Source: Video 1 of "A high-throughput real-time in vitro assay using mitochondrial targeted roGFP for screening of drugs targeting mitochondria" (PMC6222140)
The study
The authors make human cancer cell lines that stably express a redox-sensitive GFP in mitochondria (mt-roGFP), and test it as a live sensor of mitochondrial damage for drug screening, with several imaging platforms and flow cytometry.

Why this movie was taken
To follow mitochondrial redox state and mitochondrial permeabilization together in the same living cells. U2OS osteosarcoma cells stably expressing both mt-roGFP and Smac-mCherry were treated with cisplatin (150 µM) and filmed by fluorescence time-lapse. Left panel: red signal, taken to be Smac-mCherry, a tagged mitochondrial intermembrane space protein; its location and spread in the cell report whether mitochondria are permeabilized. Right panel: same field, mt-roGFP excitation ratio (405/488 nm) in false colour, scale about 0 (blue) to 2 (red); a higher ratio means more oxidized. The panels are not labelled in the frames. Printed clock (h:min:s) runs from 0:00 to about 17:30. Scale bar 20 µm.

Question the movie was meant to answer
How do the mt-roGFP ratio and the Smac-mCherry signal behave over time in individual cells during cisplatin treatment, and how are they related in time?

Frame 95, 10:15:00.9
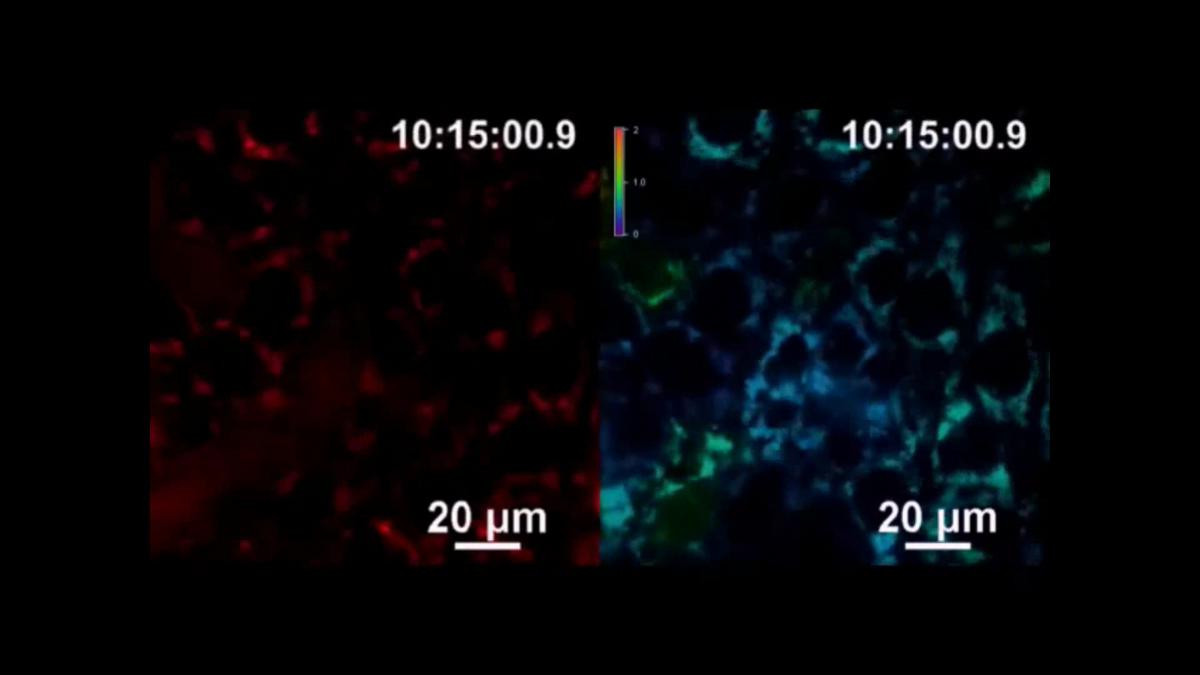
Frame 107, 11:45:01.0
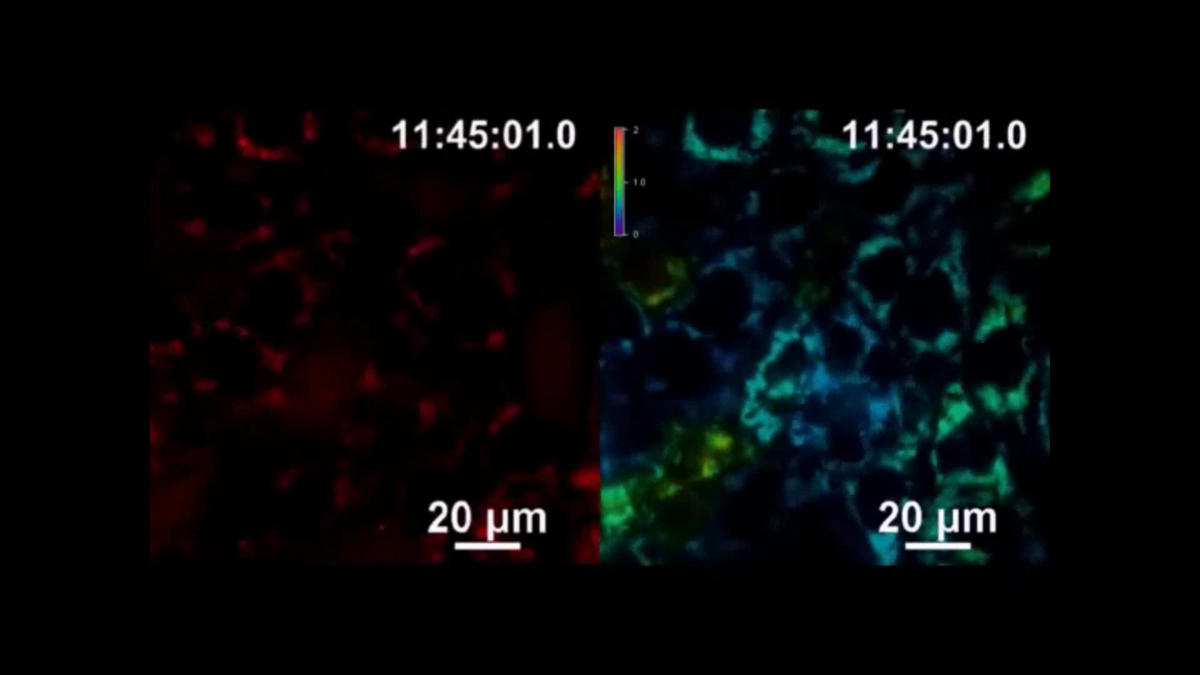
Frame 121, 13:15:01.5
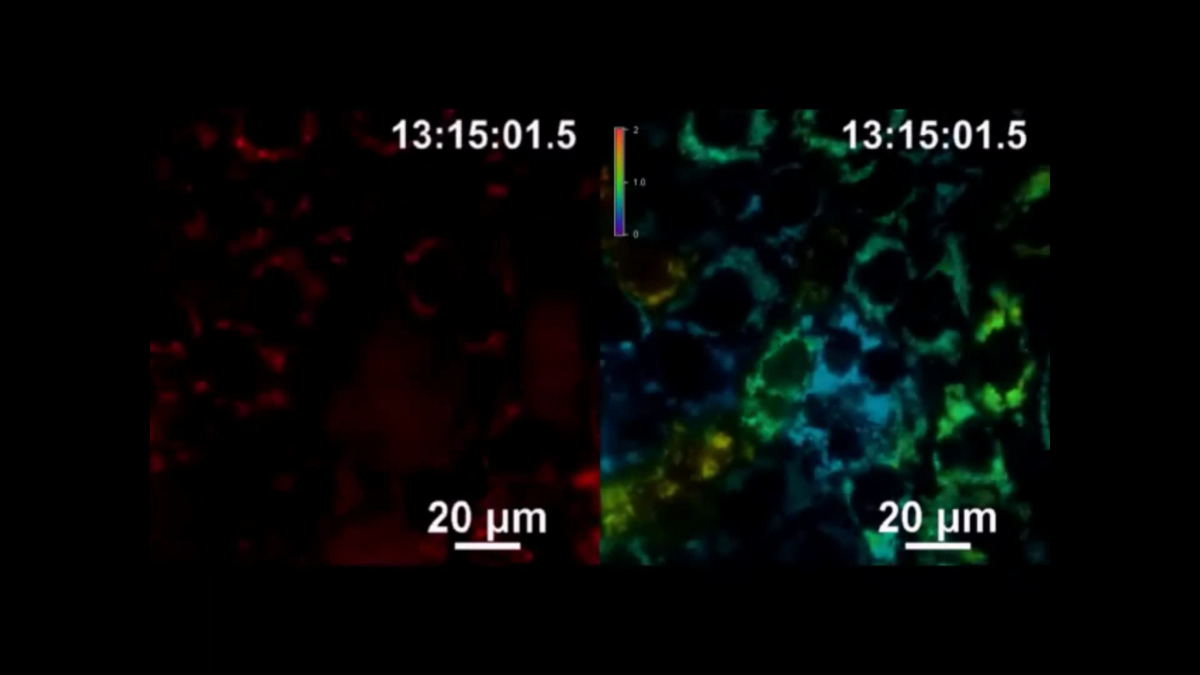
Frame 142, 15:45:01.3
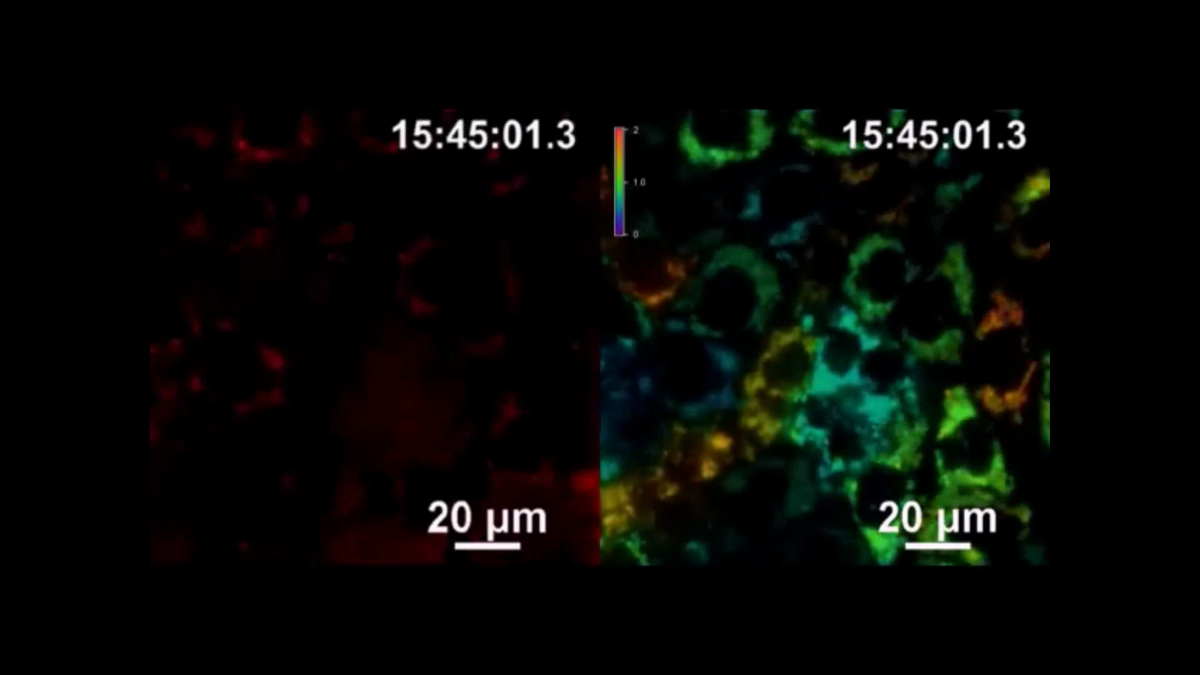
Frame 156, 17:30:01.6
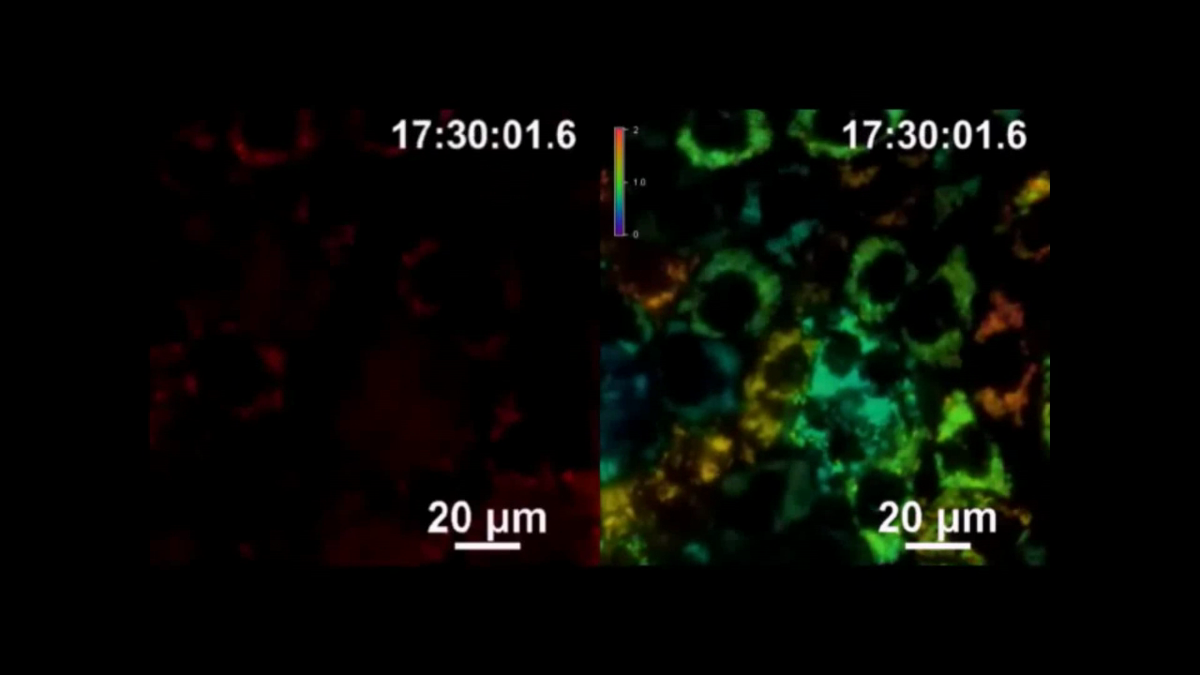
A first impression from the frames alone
The mt-roGFP pattern becomes smooth around Smac release, so the low ratio may not be a pure matrix reading. Seen: before about 12:15 the central cell shows a blurred patch with a few strands. From about 12:45, when diffuse Smac appears, mt-roGFP becomes a smooth, nearly uniform fill between the dark areas and stays smooth to 17:30. One round area gains a dim mt-roGFP fill from about 14:15, while the one next to it stays dark. Inference: part of the matrix probe may have reached the cytosol and one nucleus. If so, the slow, low ratio that seemed to show a well-defended matrix after permeabilization would partly report the cytosolic glutathione pool. Known: inner-membrane herniation and rupture can follow BAX/BAK pores in other cells. Alternatives are mitochondrial swelling and packing, a focus change, or several overlapping cells.

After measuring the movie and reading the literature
Matrix probe mostly stays put after Smac release
In one central cluster of cisplatin-treated cells, Smac spreads into round dark areas that look like nuclei, while the redox probe inside mitochondria shows no lasting spread there, so its slow, low reading is probably still mainly mitochondrial; some neighbouring cells behave differently.

Not testable here: no raw channels, z-stack, second matrix marker or DNA dye. What follows rests on one cluster in a compressed, wide-field display movie.

The question is whether the redox probe in the central cluster still sits in the mitochondrial matrix after Smac escapes. If it had leaked, the cluster's slow rise in ratio would say little about the matrix.

Seen: a wedge of mt-roGFP does become smooth by 12:45, as Smac, which left its spots between 11:45 and 12:00, becomes diffuse. But the wedge was nearly as smooth at 6:00 (CV 0.04, then 0.12, then 0.02-0.03), and the cluster as a whole becomes slightly more granular. The reported dim fill of one round area at 14:15 is mainly a colour change; its brightness peaked earlier, at 23-24, and had fallen to 15-16 by then.

The two colours can be compared in the same places. After registration, Smac reaches about 0.9 of cytoplasmic brightness in 2 of 3 round areas and 0.57 in the third. mt-roGFP shows no lasting rise in 3 of 3: A peaks at 0.17 and returns to 0.10-0.12, C and B fall. Inference: if these are nuclei and much of the probe were free, it should have filled them. A small or brief leak is not excluded; the rise in A and the filling of the lower patch point that way, and the Smac signal is dim and blocky.

This does not extend to all cells. Of 6 Smac-releasing cells or clusters measured roughly, mt-roGFP over the nucleus rises in 3. The left cell goes from about 0.15-0.19 to 0.24-0.33; the top-left rise is transient and may be its ring; the bottom-left cell goes from 0.38 to 0.59 and looks filled throughout by about 9:00-9:30. Leakage, rounding and autofluorescence cannot be told apart there.

So for the central cluster, crowded bright mitochondria seen with a 20x/0.7 NA objective is the best reading, at 0.75; swelling or overlapping cells may add to it. Known work covers both outcomes: a matrix protein can escape in U2OS cells when caspases are blocked, and the inner membrane was intact at 11 of 12 outer-membrane ruptures in HeLa cells.

The source paper shows this cluster in Fig. 2D with white arrows through 17:30 and reports ratio and Smac; the passages read do not test where the probe is. Other movies lack Smac. The first reader's caution is reasonable, but the pixels mostly speak against a large leak in this cluster.

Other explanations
(a) Much of the probe leaks in this cluster (first reader). For: brief rise of A, lower patch filling. Against: no lasting rise in 3 of 3 areas. About 0.08. A small or transient leak below detection, compatible with the main claim, about 0.2.
(b) Focus change. For: single-plane wide-field; texture shifts. Against: neighbours do not blur at 12:45, whole-panel texture 0.25 to 0.27. About 0.1 as main cause.
(c) Swelling or packing of mitochondria: compatible, cannot be separated from crowding here.
(d) Several overlapping cells: plausible, three round areas with unequal Smac (0.57 v 0.88-0.94).
(e) Compression: can smooth the wedge and smear Smac; unlikely alone to give opposite behaviour in the two panels.
(f) Bottom-left fill: nuclear brightness 26 to 44, nucleus/90th-percentile rim about 0.45 to 0.70, then fades. Leak, rounding or 405-excited autofluorescence are undecided, since the ring also contracts and brightens (rim 58 to 82). It shows the measure can detect a fill, not that the fill is a leak.

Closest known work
Nearest: PMC6120664 (Riley 2018), opened: U2OS cells; cites earlier work that the inner membrane stays intact; with caspase inhibition a matrix protein, TFAM, escapes 10-100 min after outer membrane permeabilization, not in all mitochondria. Differs in drug, caspase block, marker, resolution.
PMC6361589 (Ader 2019), opened: inner membrane intact in 11 of 12 outer-membrane ruptures by cryo-tomography. Fits Smac out, probe in; not redox time-lapse.
PMC6222140, opened: same movie, no localization test.
PMC5520905, abstract only: oxygen after cytochrome c release.
Left as new: only a two-colour comparison in one cisplatin-treated cluster; no new principle.

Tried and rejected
First registration failed (search window excluded the true shift); one script returned nothing; a check gave 451 px. Ring percentiles mix neighbours in crowded cells, so the six-cell count is rough. Intended control holes were poor: 885 is stable at 0.07-0.15, then 0.01-0.05 late, but 745 falls 0.65 to 0.02 and 685 falls 0.99 to 0, so they give no clean baseline. Colour bar too small to convert hue to ratio. Focus loss as main cause rejected. Searches gave no closer paper.

